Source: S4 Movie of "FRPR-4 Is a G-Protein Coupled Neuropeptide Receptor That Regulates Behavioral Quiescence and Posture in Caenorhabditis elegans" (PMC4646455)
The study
The authors ask what FRPR-4, a G-protein coupled receptor, does in the worm. They test which peptides act on it in cultured cells, and they remove the gene or add extra copies of it in living worms and examine behaviour.

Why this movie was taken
It shows one first-day adult of strain NQ480, which carries an integrated array with multiple copies of the frpr-4 gene under its own promoter, free on an agar surface without bacterial food. A wild-type (N2) worm filmed under the same conditions is in a separate movie. Single panel, greyscale, from a camera on a stereomicroscope; the worm is the dark object on the grey agar. No fluorescent marker is shown. The first frame carries the printed label "frpr-4 Over-Expression". Playback is 16 times real speed; no clock or scale bar is seen in the first and last frames, and the frame interval and scale are not stated.

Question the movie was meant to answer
How does a worm with extra copies of frpr-4 move and hold its body on agar without food?

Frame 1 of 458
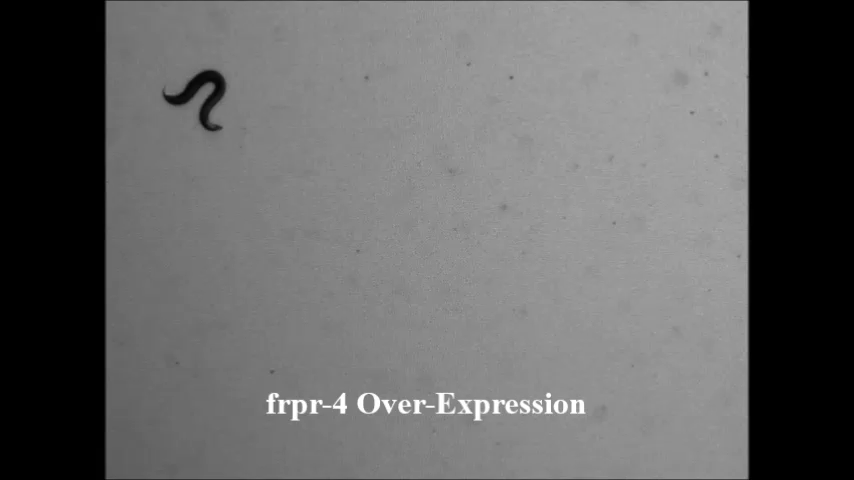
The worm is a one-day-old adult hermaphrodite lying on its side, so its dorsoventral bends fall in the plane of the agar. Its body-wall muscles work against a pressurised fluid core and elastic cuticle. Cholinergic motor neurons contract the muscle on one side while GABA neurons relax the opposite side, and passing this bend along the body drives crawling. Command interneurons select forward or reverse, and neuropeptides acting through G-protein coupled receptors such as FRPR-4 tune how deep the bends are and how often the worm turns or pauses. Off food, well-fed wild-type adults usually crawl actively, with reversals and turns early on. Extra frpr-4 copies should make the cells that normally express it more sensitive to its peptides, so any change in posture or travel points to what those cells control.

Here the worm holds about one and a half waves, with one mid-body bend so deep that the flanking segments lie almost parallel. The finely tapered end is probably the tail, and the blunter, paler-tipped end, curled the other way, the head. Muscle on the inside of that bend is presumably strongly contracted. One still cannot tell an exaggerated crawling wave from a turn or a held posture; later frames must show whether the bend travels.

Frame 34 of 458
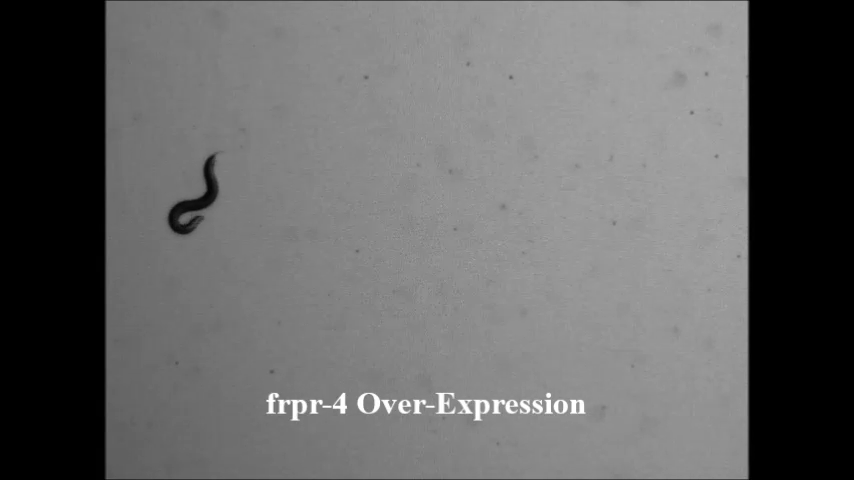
The worm is crawling forward, with its motor circuit sending bends from head to tail, so the deep mid-body bend was not a fixed posture. That bend passed back into the tail while the blunt end pushed out and swept to the other side. Its leading position and the trailing tapered tip support the earlier head and tail assignment. Each new bend stays almost fixed on the agar while the body slides through it, so muscle contraction is becoming thrust with little slip. The animal advances by roughly a body length, and the wave is intact.

By the end, the anterior has curled into a tight hook, with the head pointing back toward the body while the tail still follows its track. Head and neck muscles on the inner side are presumably strongly contracted, probably by head motor neurons. This could be the start of an omega-like turn or an exaggerated head bend. Extra FRPR-4 signalling might favour such deep bends, but wild-type worms also turn sharply off food, so one hook is not evidence; repetition would be.

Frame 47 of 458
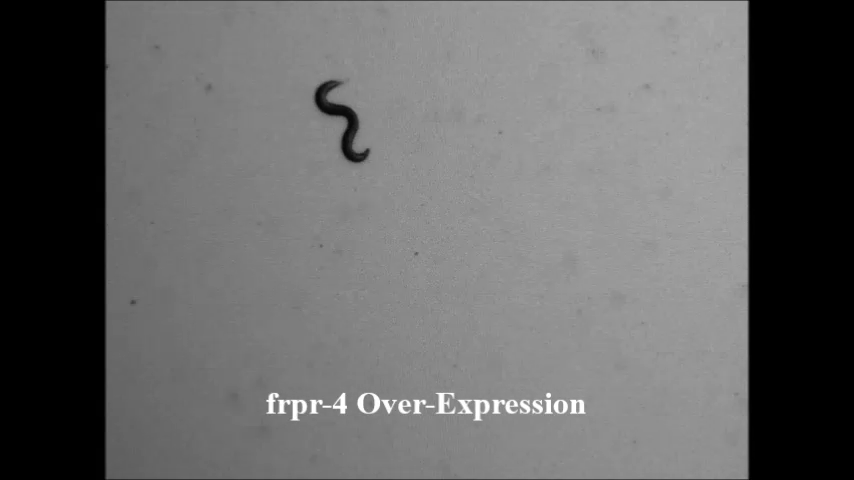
The worm did not close the hook into an omega turn; it fed the bend into its forward wave. The head swung out the other way, and the tight anterior bend passed through mid-body and now lies close to the tail, with no visible reversal. Forward drive then dips: over the last few frames the trunk barely slides along its path while only the head keeps bending. Because the plate itself was moved, as the agar specks show, the jump across the field is not crawling distance.

While the bend passed, a second deep bend formed on the opposite side, folding the body into a compact S. The head has now curled back to the same side as before, though less tightly, completing about one undulation cycle. Alternation between the two muscle sides is therefore intact, and the strong head bend is being relayed backward, in other worm studies partly by stretch-sensitive coupling between motor neurons. Deep bends on both sides favour an exaggerated wave over a single turn, which extra FRPR-4 could promote, but only the wild-type movie can show whether this depth is unusual.

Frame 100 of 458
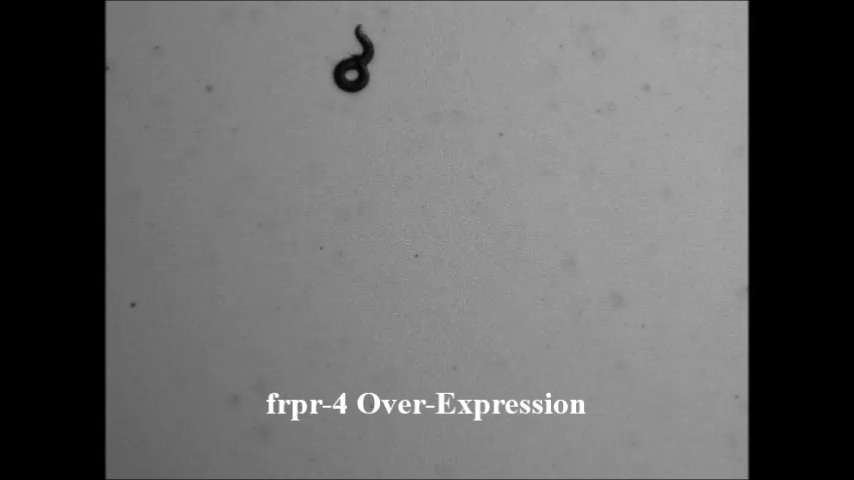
The worm has reversed and then coiled fully, so this looks like a reversal followed by an omega-like turn. The head first straightened, but then the whole body ran backward for roughly one body length: the tail pushed out behind and curled round, while the head withdrew along its own track, with its neck hooking briefly on the way. Command neurons such as AVA, which drive A-type motor neurons, probably took over from forward AVB and B-type output.

As the tail slid past the withdrawing head, the body closed into a loop. The head then swept along the inside of the ring in the same direction as the trunk's bend, and the fine tail began to be drawn in, so forward drive had returned. Muscle along the ring's inner side is probably contracted along most of the body. In other work, turns after a reversal use ventral head and neck bending driven by SMD and RIV motor neurons, but the ventral side is not resolvable here.

The pale head tip emerged on the far side, drew back under the ring for several frames, and then pushed out again with its tip bending the other way. The worm thus lingered in the coil. This is deeper than the earlier hooks and consistent with excess FRPR-4 signalling, although reversal followed by a turn is itself normal behaviour.

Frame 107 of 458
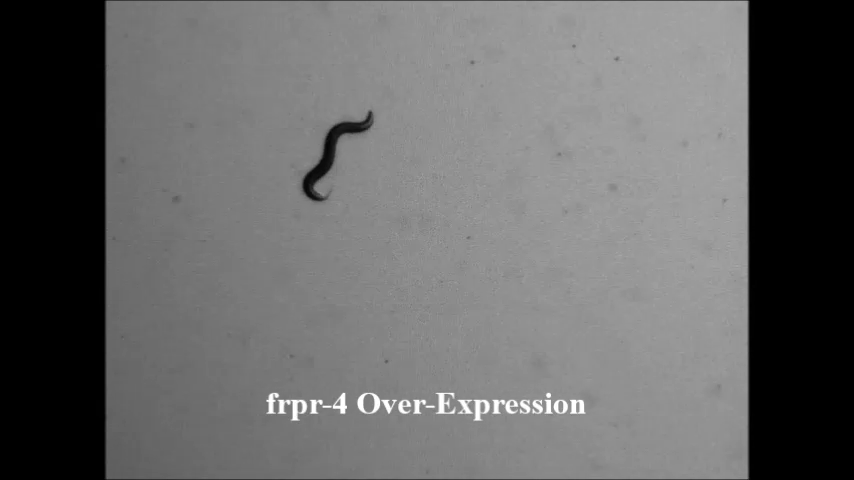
The worm has crawled forward out of its coil, so the ring was a deep bend that the body passed through rather than a muscle lock. The head and neck lead away while the trunk slides through the loop, which stays almost fixed relative to the agar specks even as the plate is moved. The loop opens when the fine tail draws through the crossing point, leaving only a hook at the tail. Forward drive has clearly replaced the reversal that led into the coil, and the fine trailing tip supports the earlier head and tail assignment.

The motor circuit has restarted ordinary alternation: the anterior bends to one side, that bend begins passing back, and the head tip then flicks the opposite way. These new bends are clearly shallower than the ring. If excess FRPR-4 signalling deepened the turn, it did so without blocking the switch from backward to forward or the return of the travelling wave. Whether coils recur, and whether each follows a reversal, will test that.

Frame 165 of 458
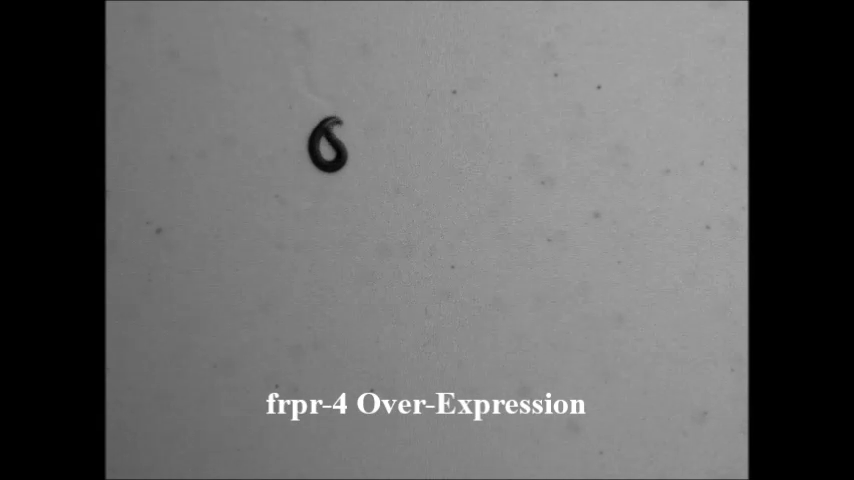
The worm has reversed again and folded into a second ring, this time closed by the tail. After leaving the earlier coil it crawled forward, alternating bends between the two sides, with the neck bend again becoming deep. Its drive then switched: the head withdrew along the path it had just made, the tail pushed out behind, and the body lay back over its old track. The specks hold still here, so this was a real reversal. Command neurons such as AVA, which drive A-type motor neurons backward, probably took over from forward AVB and B-type output.

Backward travel continues as the ring forms. The leading tail hooks deeply to one side, curls back and crosses the neck, while the pale-tipped head keeps withdrawing toward the crossing and leaves a faint track behind it. This is therefore a backward wave deep enough to make the body cross itself rather than a head-driven omega turn. It bends toward the same side as the first coil. Recurrence supports exaggerated bending, perhaps promoted by excess FRPR-4, and shows that it can affect backward as well as forward movement.

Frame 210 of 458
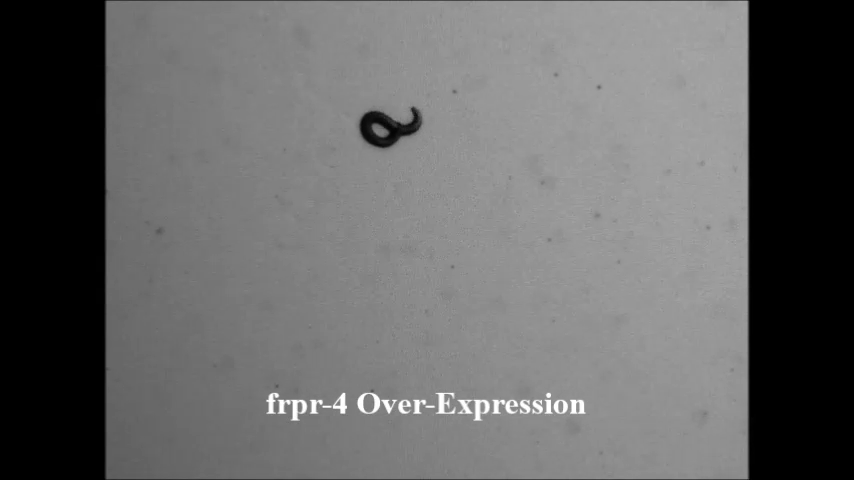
The worm kept reversing out of the second ring and then closed a third, much tighter coil. The end that slid out over the neck was the tail: it led away through alternating bends while the blunter head withdrew along the old path. The whole reversal covered about two body lengths. The tail then curled round, met the trailing head and slid across it, as before the first coil.

Only then did drive switch forward. The paler head tip swept inside the ring in the same direction as the trunk's bend, while the fine, whip-like tail was drawn in from the other side. The head emerged beyond the ring, drew partly back for several frames, and pushed out again. The ring stays almost fixed on the agar, so the body is sliding through a maintained bend.

All three rings bend toward the same body side, and both head-driven coils formed as a reversal ended. Omega turns elsewhere follow reversals and are ventrally biased, so this could be that normal program, although ventral cannot be identified here. Extra FRPR-4 signalling might deepen and prolong the turn, or deepen the backward wave feeding into it, rather than trigger coils by itself; the wild-type comparison remains essential.

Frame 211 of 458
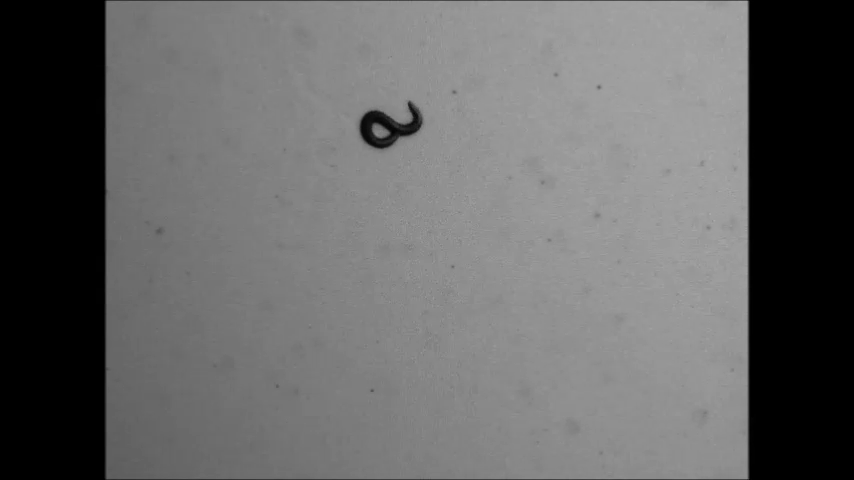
The worm is still in its third coil and is probably creeping forward through it. The ring keeps its place on the agar while the free end beyond the crossing reaches slightly farther and bends less tightly at its tip. At the crossing, the overlap thins and the ring's opening widens slightly, as expected if the trailing end is being drawn in. The specks do not move, so this small shift belongs to the animal.

The emerging end has a paler tip, which fits the head and modestly supports the idea that forward drive persists. Its bend runs opposite to the ring, so neck muscle on the other side is probably already contracting while the trunk still holds the deep bend. Extra FRPR-4 may deepen a bend without stopping alternation, but one short step cannot test that.

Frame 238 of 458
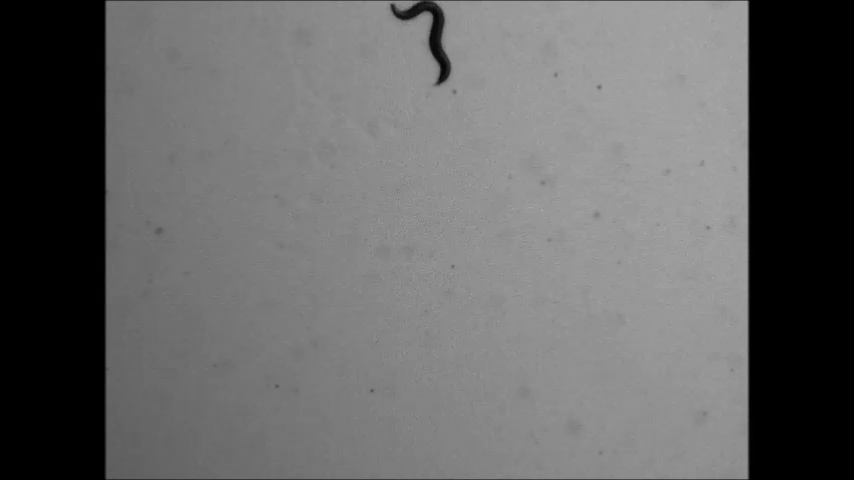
The worm has crawled out of its third coil by sustained forward drive, confirming that the emerging paler tip was the head. The ring opens within a few frames as the trunk and fine tail slide through, leaving a hook at the tail that soon relaxes. The body then advances about one body length with no visible reversal, leaving a faint track at the coil site while the specks stay still.

The motor circuit alternates bends between the two sides again. The head hooks sharply toward the side opposite the ring, but then swings back, and the deep neck bend passes through the trunk toward the tail. Another strong bend to that same side follows, turning the anterior across the travel direction. Opposing head and neck muscles therefore ended each swing before it closed into a coil. Excess FRPR-4 signalling might let bends run deeper before that switch, but both head-driven coils so far formed as a reversal ended, and these deep forward bends propel the animal effectively without closing.

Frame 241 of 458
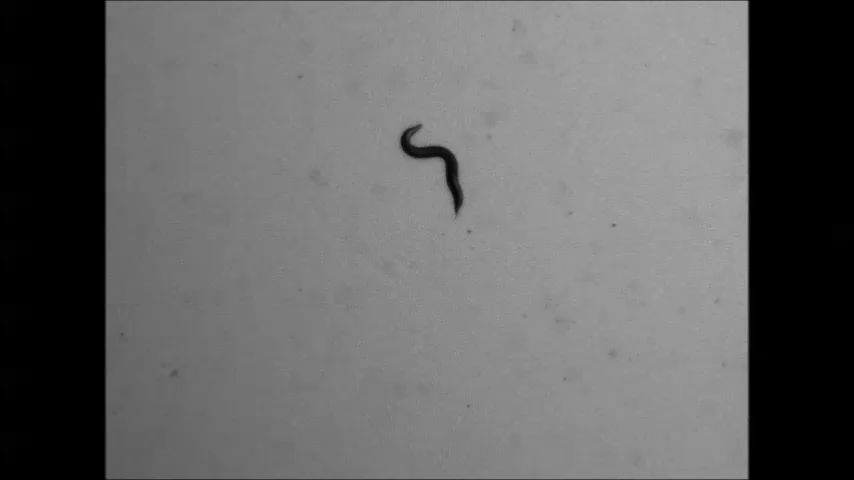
The worm keeps crawling forward while its head and neck bend deeply to the side opposite its mid-body bend, so left-right alternation is intact. The head turns progressively across the three steps, until the paler tip points back over the neck in an open hook. Meanwhile the fine tail draws away from the nearby agar speck, and the mid-body bend stays nearly fixed on the agar as trunk slides through it. The plate was moved again, so the large shift across the field is not crawling.

Muscle inside the hook is presumably shortening under continued head motor neuron drive while the trunk relays the older bend backward. If the earlier side assignments hold, this hook is on the side of the last two coils, so it could be the start of a fourth. Earlier hooks also unwound into the forward wave, so this one is not yet evidence for the impaired switching that excess FRPR-4 might cause.

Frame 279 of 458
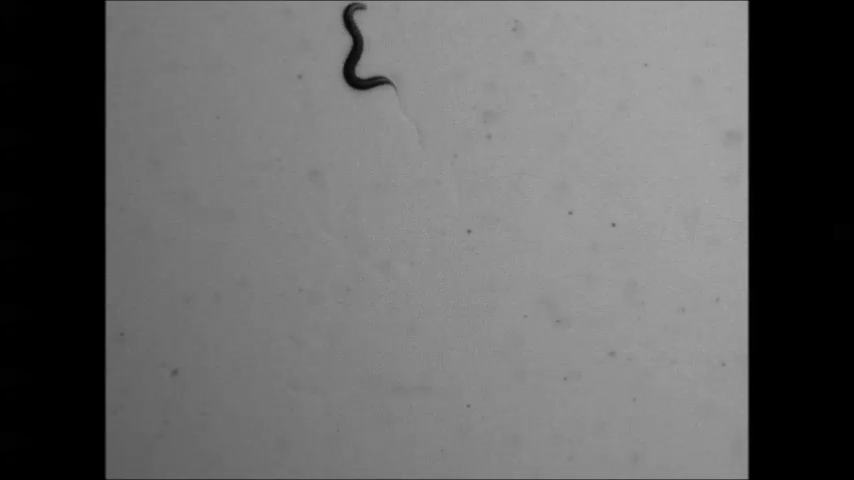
The worm did not turn the hook into a fourth coil; opposing neck muscles reversed it, and the bend passed back into the trunk. The head then swung regularly from side to side through about three full cycles. Each bend travelled toward the tail as a new one formed in front, so the head oscillator and trunk wave stayed coupled under steady forward drive. The specks hold still while the worm advances roughly one body length, and the tail leaves a single sinuous track, with no reversal seen.

Bend depth still varies from cycle to cycle. Most bends are moderate, but a late one becomes a near right-angle fold that stays almost fixed on the agar as the trunk slides around it. The head is now hooked to the same side as in the last note. Excess FRPR-4 signalling, if responsible, probably raises the chance of an occasional overdeep bend rather than disrupting the crawling rhythm.

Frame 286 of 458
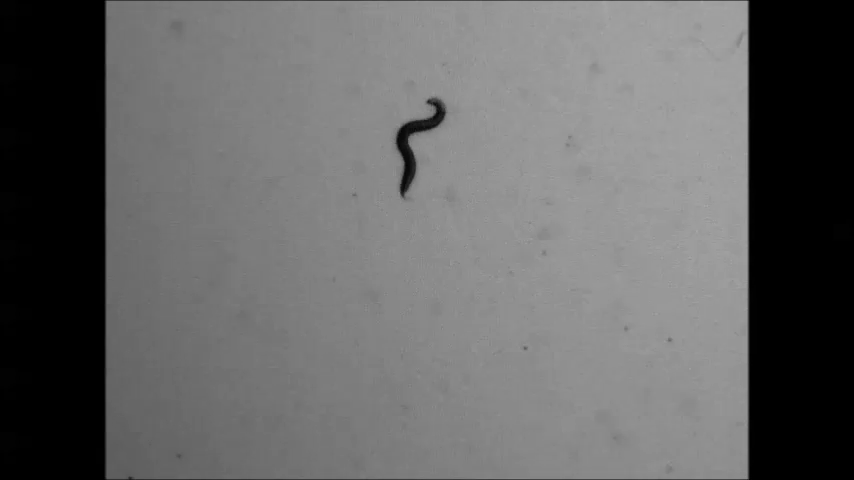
The worm keeps crawling forward, and its head and neck have switched bending side, so the hook in the last note became the next travelling bend instead of a coil. The head first extends out of the hook, then its tip flicks the other way and keeps curling until it points back across the neck. Meanwhile the old hook has become a firm bend behind the neck, and the near right-angle fold runs off the tail as the tail slides along its own track. The plate was moved again, but relative to the specks the worm advances only a fraction of a body length.

Opposing neck muscles have presumably taken over, perhaps with stretch feedback helping to end the earlier contraction. The new hook is opposite to the last two coils, if the side assignments hold. Deep head bending is therefore not restricted to one side, so any FRPR-4 effect may reach circuits for both muscle sides, although only one-sided bends have clearly closed recently.

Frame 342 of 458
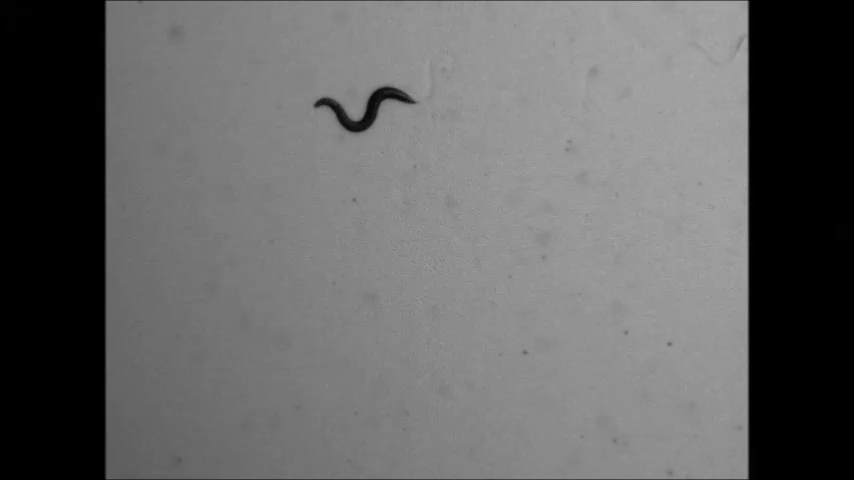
The worm has made another deep turn, this time a clear omega turn that reorients it. The hook in the last note did not close: the head swung out the other way and that hook passed into mid-body. On the next bend to the hook's side, forward progress nearly stopped for about ten frames while the head kept curling, until it doubled back against the trunk. No sustained reversal is visible beforehand, unlike the head-driven coils.

The head then crossed over the posterior body as the tail was drawn up and through the loop, leaving a faint curved track at the turn site. Drive therefore stayed forward or paused, and the worm leaves on a heading roughly perpendicular to its approach, again with alternating, moderately deep bends.

If the side assignments hold, this loop closed opposite to all three earlier rings, so closure is not confined to one side. In other work, deep turns are strongly biased to the ventral side (PMC5030097), so a dorsal closure in one case or the other would be unusual. Extra FRPR-4 signalling could let a forward bend on either side run too deep, but off-food wild-type worms also make omega turns.

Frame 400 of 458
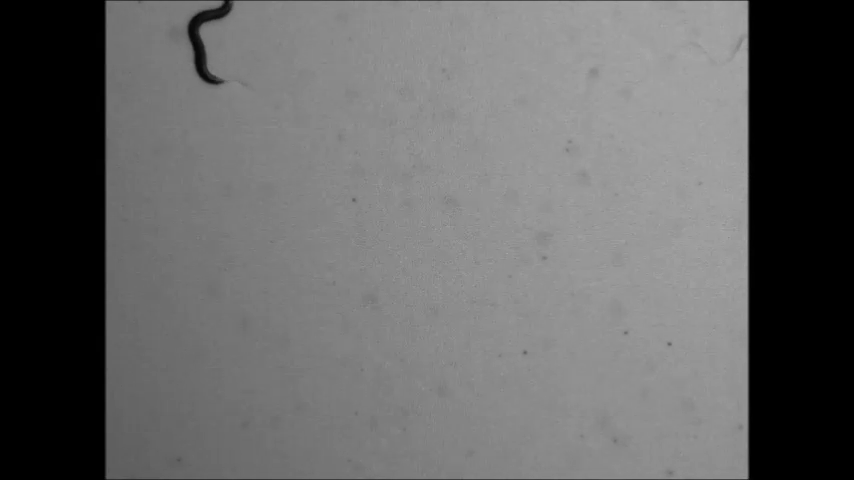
The worm keeps crawling forward, and its motor circuit carries deep head and neck bends into the wave without closing another coil. The head hooks to one side, swings back into a compact S, then hooks to each side again as older bends pass along the trunk. The specks hold still, so the advance of over a body length is genuine, and no clear reversal is seen. Partway, forward drive dips: for several frames the trunk and tail hardly move while the head uncurls and swings to the other side, so head bending can continue while thrust nearly stops.

Bend depth varies along the body. As travel picks up again, the trunk is stretched into shallow bends while the head stays tightly hooked. This suggests that head and trunk amplitude can differ, and that any FRPR-4 effect is not constant whole-body overcontraction. The hook then becomes a near right-angle neck bend, and the head leads away through it, turning the worm's heading by roughly a quarter turn. Strong head bending can thus steer without an omega turn. The tail follows, leaving a faint track, but the anterior is now leaving the field, so its next bend cannot be fully judged.

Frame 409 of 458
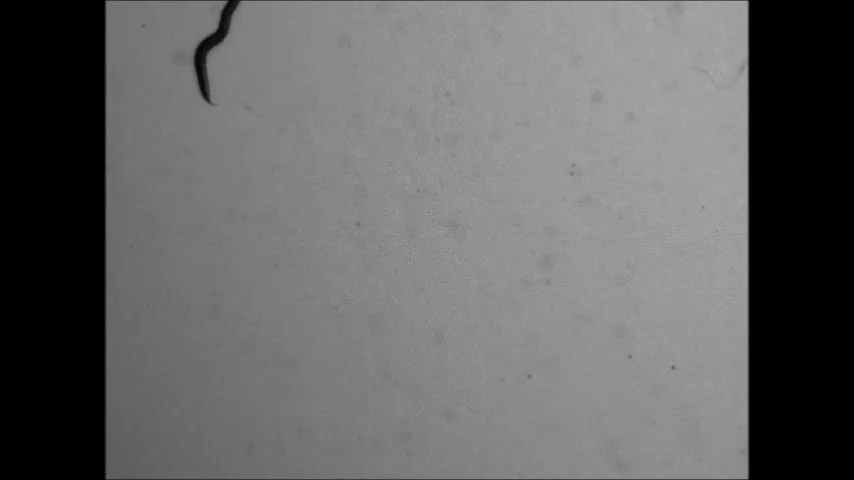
The worm crawls forward a little way and then nearly stops. At first the tail slides along its track and its hook runs off the end, leaving the tail almost straight, while the next bend forward stays fixed on the agar as trunk passes through it. The tail tip withdraws by roughly a tenth of a body length. Over the last few frames the tip hardly moves relative to the specks, and the change in position at the end comes from the plate being moved, which also brings more of the trunk into view.

The exposed trunk carries a moderate, opposite bend, so muscle contraction still alternates along the body. Forward drive, probably from AVB and B-type motor neurons, may have dipped, either as a short pause or before a switch to reverse. The head is out of view, so a new deep head bend cannot be excluded. One brief stall is not evidence that extra FRPR-4 suppresses locomotion; wild-type worms also pause.

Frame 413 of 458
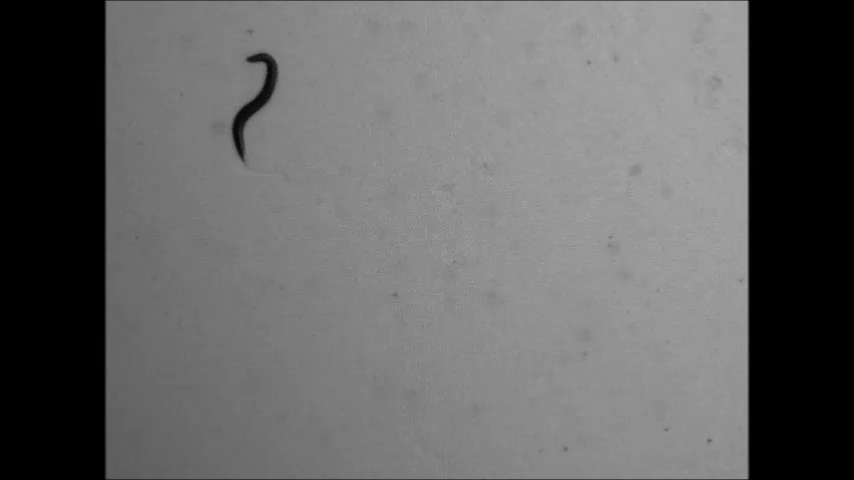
The worm has resumed forward crawling, so the stall was a brief dip in drive rather than a switch to reverse. The plate was moved again, but relative to the specks the tail tip draws forward along its track by roughly a tenth of a body length, while the posterior trunk bend stays nearly fixed on the agar as the body slides through it.

The head, now back in view, is already hooked, answering the earlier uncertainty about a new deep head bend. Over the next steps more of the head and neck feeds into that hook, until the anterior lies across the line of travel. Muscle on the hook's inner side is presumably shortening along head and neck, opposite to the side contracted in the posterior trunk, so alternation along the body persists. This deepening could steer the worm or become another coil. Earlier hooks did both, so it adds another deep head bend but no new evidence about how FRPR-4 acts.

